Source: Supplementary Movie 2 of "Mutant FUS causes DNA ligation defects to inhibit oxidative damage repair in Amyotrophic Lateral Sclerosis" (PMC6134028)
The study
The authors ask what FUS, an RNA/DNA-binding protein mutated in some ALS patients, does in the repair of oxidative DNA damage, using human cell lines, patient-derived stem cells and motor neurons.

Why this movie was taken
It is one of three movies comparing normal FUS with two ALS mutants (R521H and R521C) after local DNA damage. This one should be R521H: the caption and file order agree, but no label is visible in the first and last frames. HEK293 cells were transfected with GFP-FUS R521H and filmed live 48 h later. Green is the GFP-tagged mutant FUS; there is no other marker. A low-intensity 365 nm laser was used to make mainly oxidative damage along a track. Single panel. Images are stated to be every 15 s for 5 min, but the file has about 37 distinct frames, more than that implies, so exact times are unsure. No clock or scale bar is visible in those two frames, and their crop differs.

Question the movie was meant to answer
Does the distribution of GFP-FUS R521H change after laser damage, and if so where, when and how much?

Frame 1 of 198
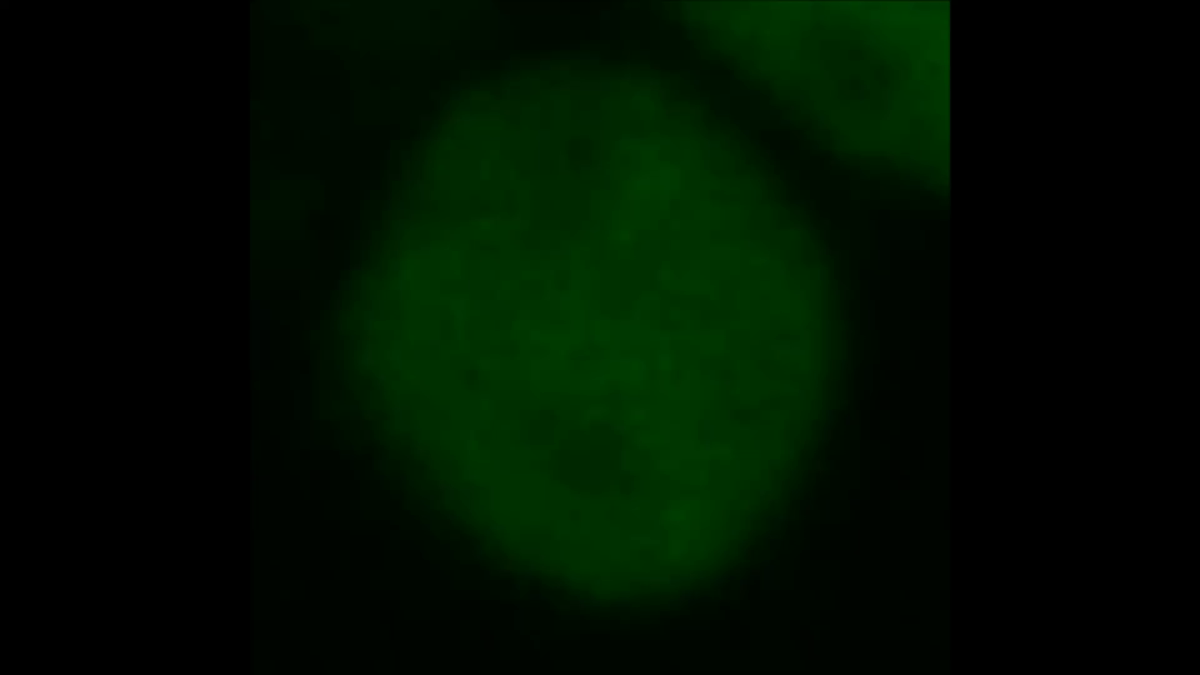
Mutant FUS fills the nucleus of this HEK293 cell and shows no concentration along a line, so either the laser has not yet fired or the protein has not yet responded. FUS is a mainly nuclear protein that binds RNA and DNA and normally works in transcription and splicing. Its C-terminal tail carries the signal read by the import receptor transportin, and R521H alters that tail; in other work this mutation weakens import only mildly. That fits this cell, where GFP-FUS R521H is far stronger in the nucleus than in the barely detectable cytoplasm around it. Within the nucleus the protein is spread through the nucleoplasm with slight unevenness, and it is depleted from a rounded region that is probably a nucleolus. Part of a neighbouring expressing cell lies alongside and may serve as an undamaged comparison.

The laser should produce oxidised bases and single-strand breaks along a track. In other studies, PARP1 senses such breaks and builds poly(ADP-ribose) chains, which draw normal FUS to the damage within seconds to minutes. The test is whether the mutant, starting from this mobile-looking, diffuse nuclear pool, also gathers there, and how fast and how strongly.

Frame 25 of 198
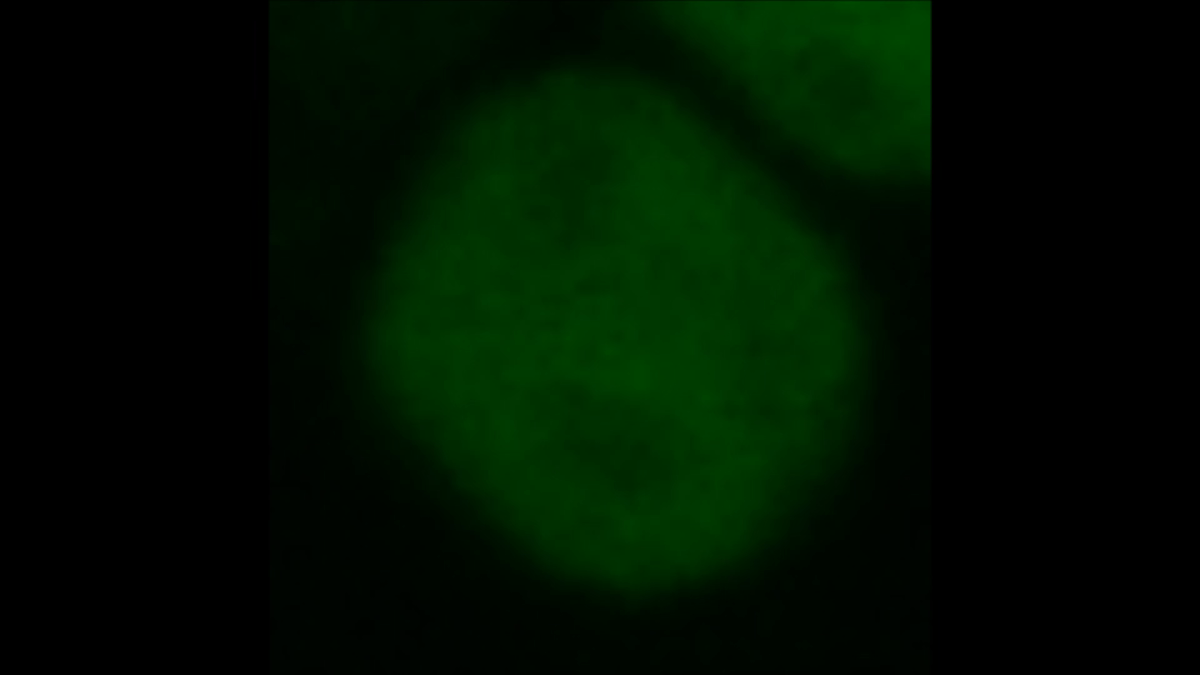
Mutant FUS remains spread through the nucleoplasm, and no track of accumulation has appeared across the nucleus. A faintly stronger patch near the nuclear centre, beside the probable nucleolus, is no greater than the unevenness elsewhere, so I would not call it recruitment. The nucleus as a whole looks slightly brighter, but the neighbouring cell does too, which points to focus or display rather than FUS being made or imported. The FUS-poor region has become broader and less sharp, and a second shows more clearly toward the opposite end; both are probably nucleoli passing through a slightly different optical plane as the cell drifts.

The cytoplasm stays almost empty, so no mutant protein is visibly leaving the nucleus. If the laser has already fired, the mutant is responding more slowly or weakly than normal FUS does in other studies, but without a marker for the damage or a firing time, this interval may simply be the baseline.

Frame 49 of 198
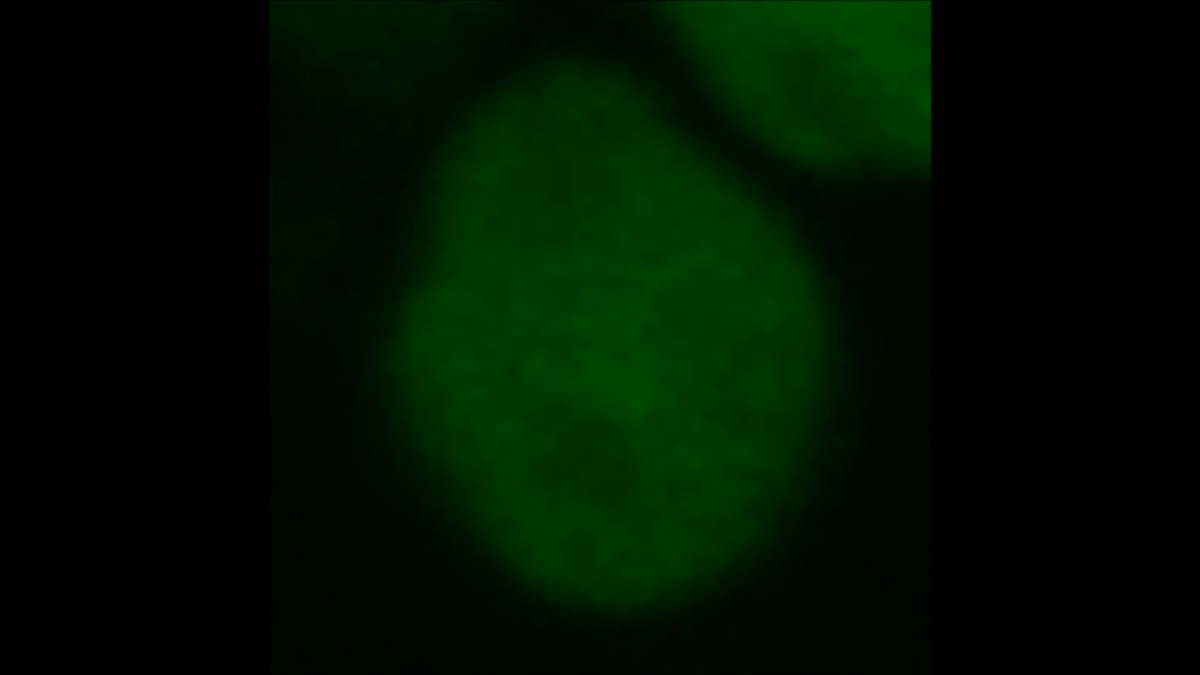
Mutant FUS stays dispersed through the nucleoplasm while the nucleus itself changes shape. Between the two frames the nucleus narrows by roughly a tenth and lengthens slightly, and its flank away from the neighbouring cell becomes gently indented. Cytoskeletal pull on a loosely attached HEK293 cell, or a slow roll or drift through the focal plane, could explain this; nothing here ties it to DNA damage. The cytoplasm remains almost empty, so the nuclear envelope is probably still holding the FUS pool in.

The slightly FUS-rich patch beside the lower probable nucleolus recurs in much the same place, so it may be a real local difference in FUS density rather than noise, as I first judged it. It is still faint and patchy, though, and has not sharpened into a track, as strong recruitment to laser-induced breaks should. The result so far fits either an undamaged baseline or a weak or delayed mutant response.

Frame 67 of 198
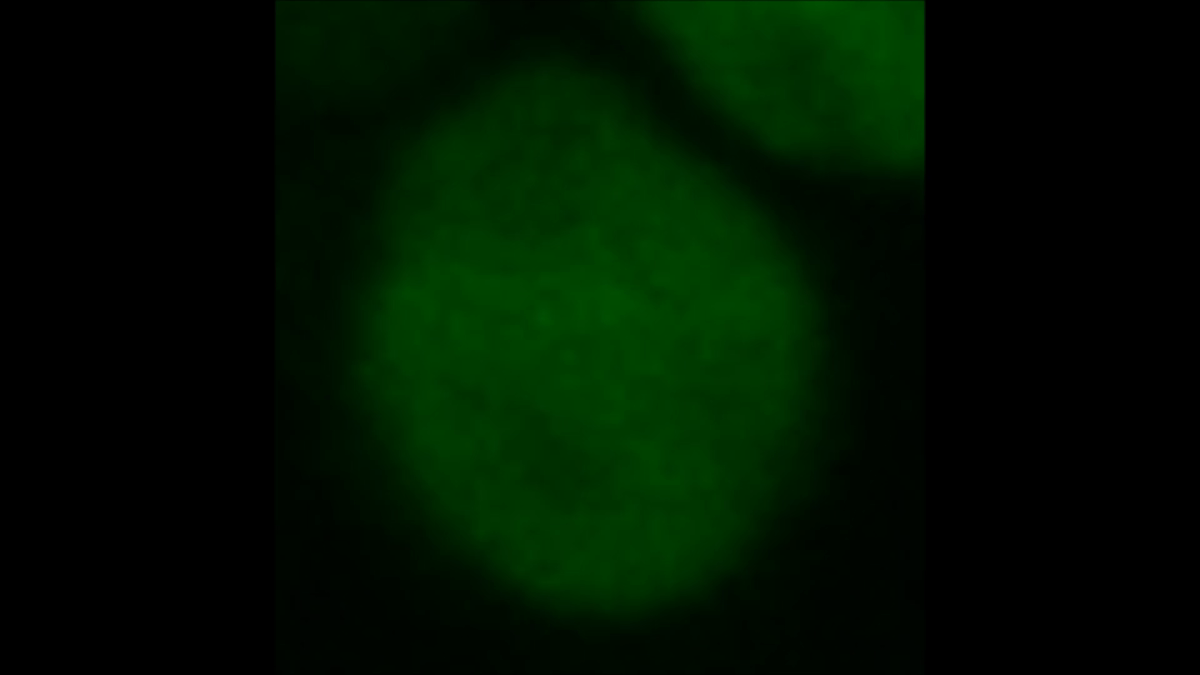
Mutant FUS is probably starting to gather in a broad, faint band across the middle of the nucleus, between the two probable nucleoli. FUS along it is about 15–20% denser than the nucleoplasm on either side and the band keeps the same place through the interval, whereas before it no line across the nucleus stood out by more than about 10%. That is the geometry expected of a laser track, and FUS drawn from the mobile nuclear pool to poly(ADP-ribose) at breaks could produce it. The band hardly strengthens once it has appeared, and FUS-poor nucleoli on either side could exaggerate it, so I would call this probable, weak recruitment, to be confirmed if it sharpens.

The nucleus begins to round up again: it becomes slightly shorter and wider, by about 2% each way, and its indented flank fills out. The earlier narrowing is therefore starting to reverse, consistent with cytoskeletal pull or a roll through focus. The cytoplasm remains almost empty, so the mutant shows no visible exit from the nucleus.

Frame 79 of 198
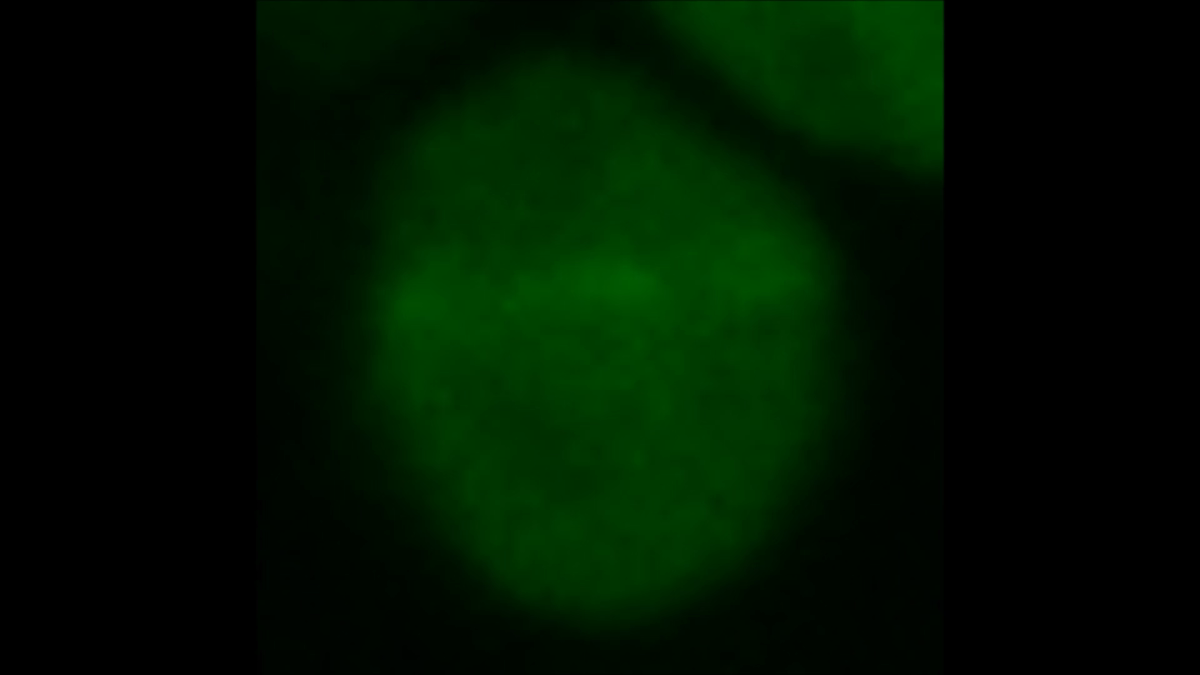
Mutant FUS is now clearly gathering along a track, so the weak recruitment I called only probable is confirmed. The band narrows and strengthens mostly in the first part of the interval, then a little more by the end, and it crosses the nucleus from flank to flank as a laser line would. The neighbouring nucleus forms no band and does not brighten, so this is local redistribution rather than a display change. The band also stands out from ordinary nucleoplasm beside it, about 1.4 times as dense, so FUS-poor nucleoli do not merely frame it.

FUS is densest at the centre and both flanks, with weaker stretches between, perhaps reflecting uneven damage or chromatin. Enrichment remains modest, and most FUS stays dispersed. Freely diffusing FUS is probably being held by poly(ADP-ribose) at breaks; in other work its RGG domains sense this polymer (PMC4560800). The R521H change in the C-terminal tail therefore does not abolish recruitment, but whether it slows or weakens it needs comparison with normal FUS.

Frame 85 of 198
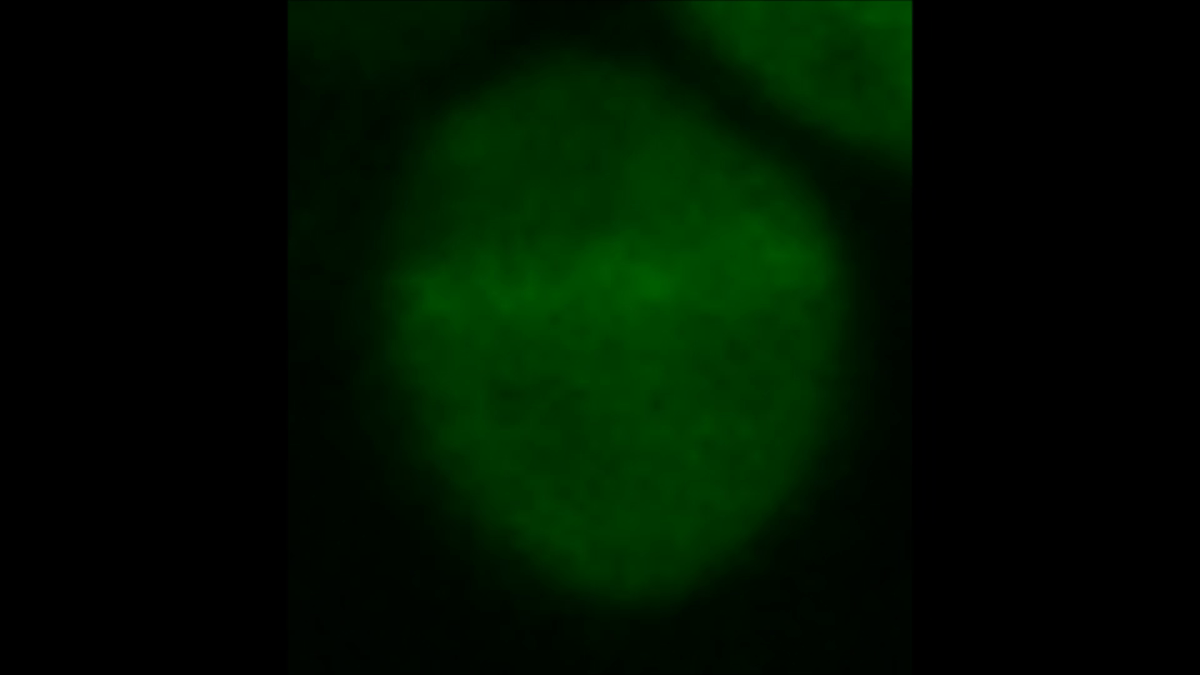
Mutant FUS is now held along almost the whole track, because the weak stretches between the centre and the two flanks have filled in. The band runs nearly unbroken across the nucleus, while its densest spots are hardly stronger than before, so recruitment has mainly evened out along the line rather than intensified at fixed foci. The central peak also shifts slightly toward the flank nearest the neighbouring cell. That weakens my suggestion that the earlier gaps marked uneven damage; small movements of chromatin or focus, or a noisy signal early in recruitment, may explain them better.

The neighbouring nucleus still forms no band. Most mutant FUS stays in the nucleoplasm, which shows no clear depletion beside the track, as expected if a large mobile pool is supplying a modest number of binding sites. Those sites are probably poly(ADP-ribose) chains, perhaps joined by FUS–FUS contacts, but this movie cannot tell them apart. The enrichment shows no sign of reversing yet.

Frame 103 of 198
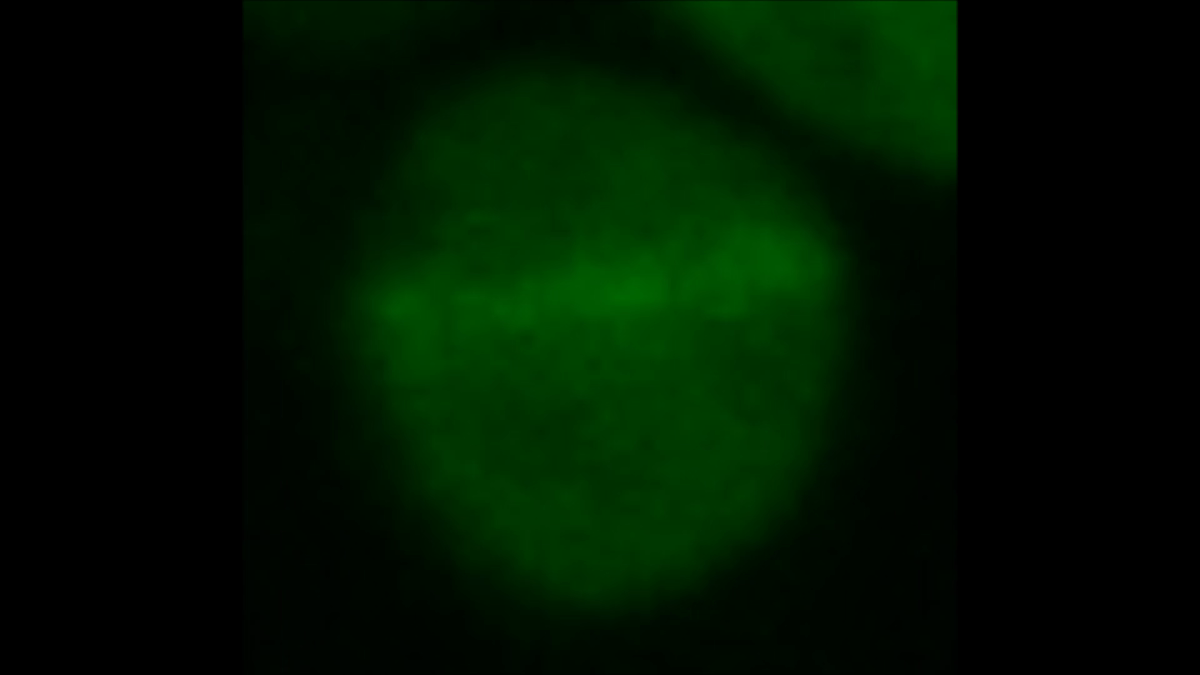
Mutant FUS keeps accumulating at the damage track, so binding there still outpaces release: the line as a whole rises from about 1.45 to 1.6 times the nearby nucleoplasm. The band becomes narrower and better defined, then retains its strength as its end near the neighbouring cell broadens into a dense patch. The centre and that near end load fastest, while the far end gains little and remains the weakest part of the line. The evening-out I described last time was therefore at most temporary, and uneven damage or chromatin becomes plausible again. The late broadening could reflect FUS spreading beyond the first breaks.

The nucleus meanwhile shortens across the track by about 7% with little change in width, so it is still rounding up; that change of shape or focus may contribute to the broad patch. The neighbouring nucleus still forms no band, which supports local capture. The surrounding nucleoplasm remains well filled and the cytoplasm nearly empty, so the FUS probably comes from the existing mobile nuclear pool. In other work poly(ADP-ribose) seeds FUS assemblies that its prion-like low-complexity domain amplifies (PMC4560800); such FUS–FUS contacts could prolong accumulation here, but continued poly(ADP-ribose) synthesis would look the same.

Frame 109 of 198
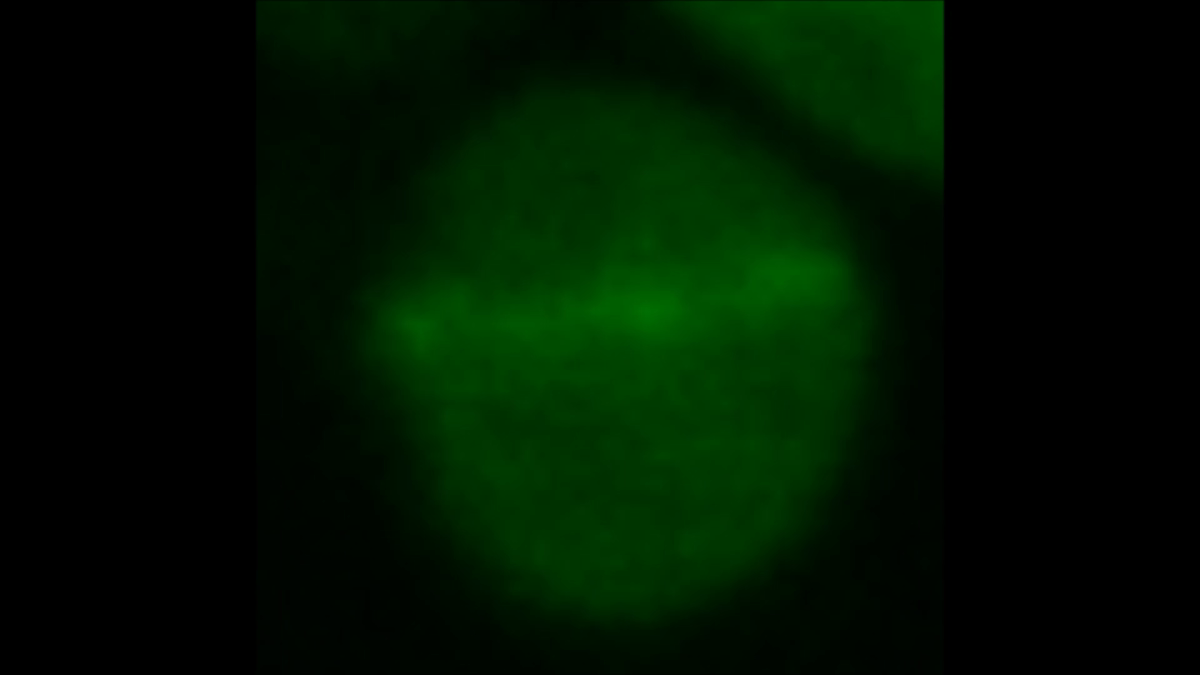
Mutant FUS stays bound along the damage track and concentrates into a tighter line, with only a small net gain. The central focus is more compact and slightly denser, while the broad patch at the end near the neighbouring cell narrows back toward the line. This argues against my suggestion that FUS was spreading beyond the first breaks there; a change of focus or local chromatin movement now seems likelier.

The centre remains densest and the near end second, while a small spot at the far nuclear edge is still the weakest of the three, so this uneven pattern is at least partly persistent, as expected if breaks or FUS-binding chromatin are unevenly distributed. Recruitment is slower over this step, but one small step cannot establish a plateau. The nucleoplasm beside the track is still well supplied and the cytoplasm nearly empty, so neither depletion of the nuclear pool nor export of the mutant is evident.

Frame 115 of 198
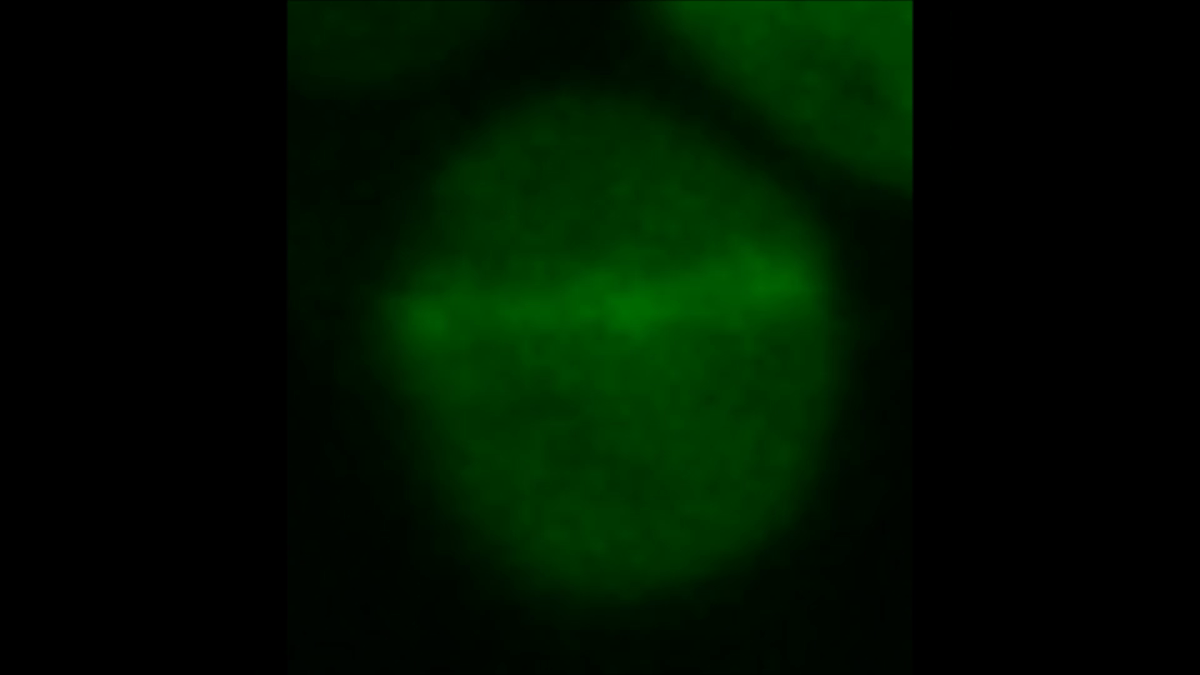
Mutant FUS continues to gather along the track, mainly in its weaker stretches. The segments on either side of the central focus fill in, so the band crosses the nucleus more continuously, while the centre and both ends gain only a few per cent. This fits slower loading at the densest points while FUS still binds between them, though a small chromatin or focus shift could also smooth the line. Because a similar evening-out partly reversed before, I would not yet call it lasting. The neighbouring nucleus still forms no band, the nucleoplasm shows no obvious depletion, and the cytoplasm stays nearly empty, so retention remains local and nuclear.

The nucleus keeps its width and length to within about 2%, its smaller appearance being only a change of zoom. The rounding-up that accompanied the first loading of the track has therefore stopped or paused while FUS goes on accumulating, so the gain along the line does not depend on that change of shape.

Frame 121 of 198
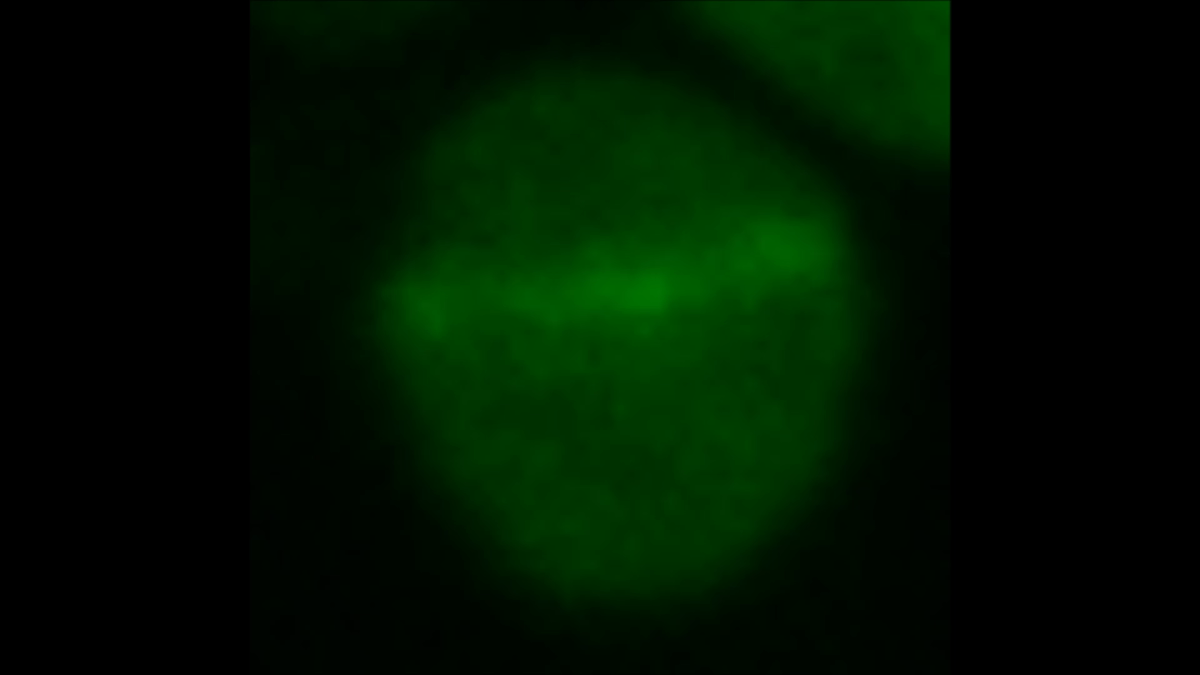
Mutant FUS gathers further along the damage track, now mainly at the centre. The central focus becomes more compact and about a tenth denser, reaching roughly twice the density of the nucleoplasm, and the stretch leading from it toward the far end also gains. The link to the end near the neighbouring cell is kept, so the filling seen last time has not reversed; it stands out less only because the centre rises above it. The far end remains the weakest site. An uneven set of breaks or FUS-binding chromatin still fits this pattern, although sharper focus at the centre could add to its gain.

The track also tilts and bends, steepening from about 6° to 10° as its end near the neighbour moves with the nuclear flank, so the nucleus has probably turned or deformed slightly. The track moves with it, as expected if FUS is held on chromatin.

The undamaged neighbour dims slightly while the track strengthens, which argues against general brightening. FUS capture therefore still outpaces release, with no sign of dispersal.

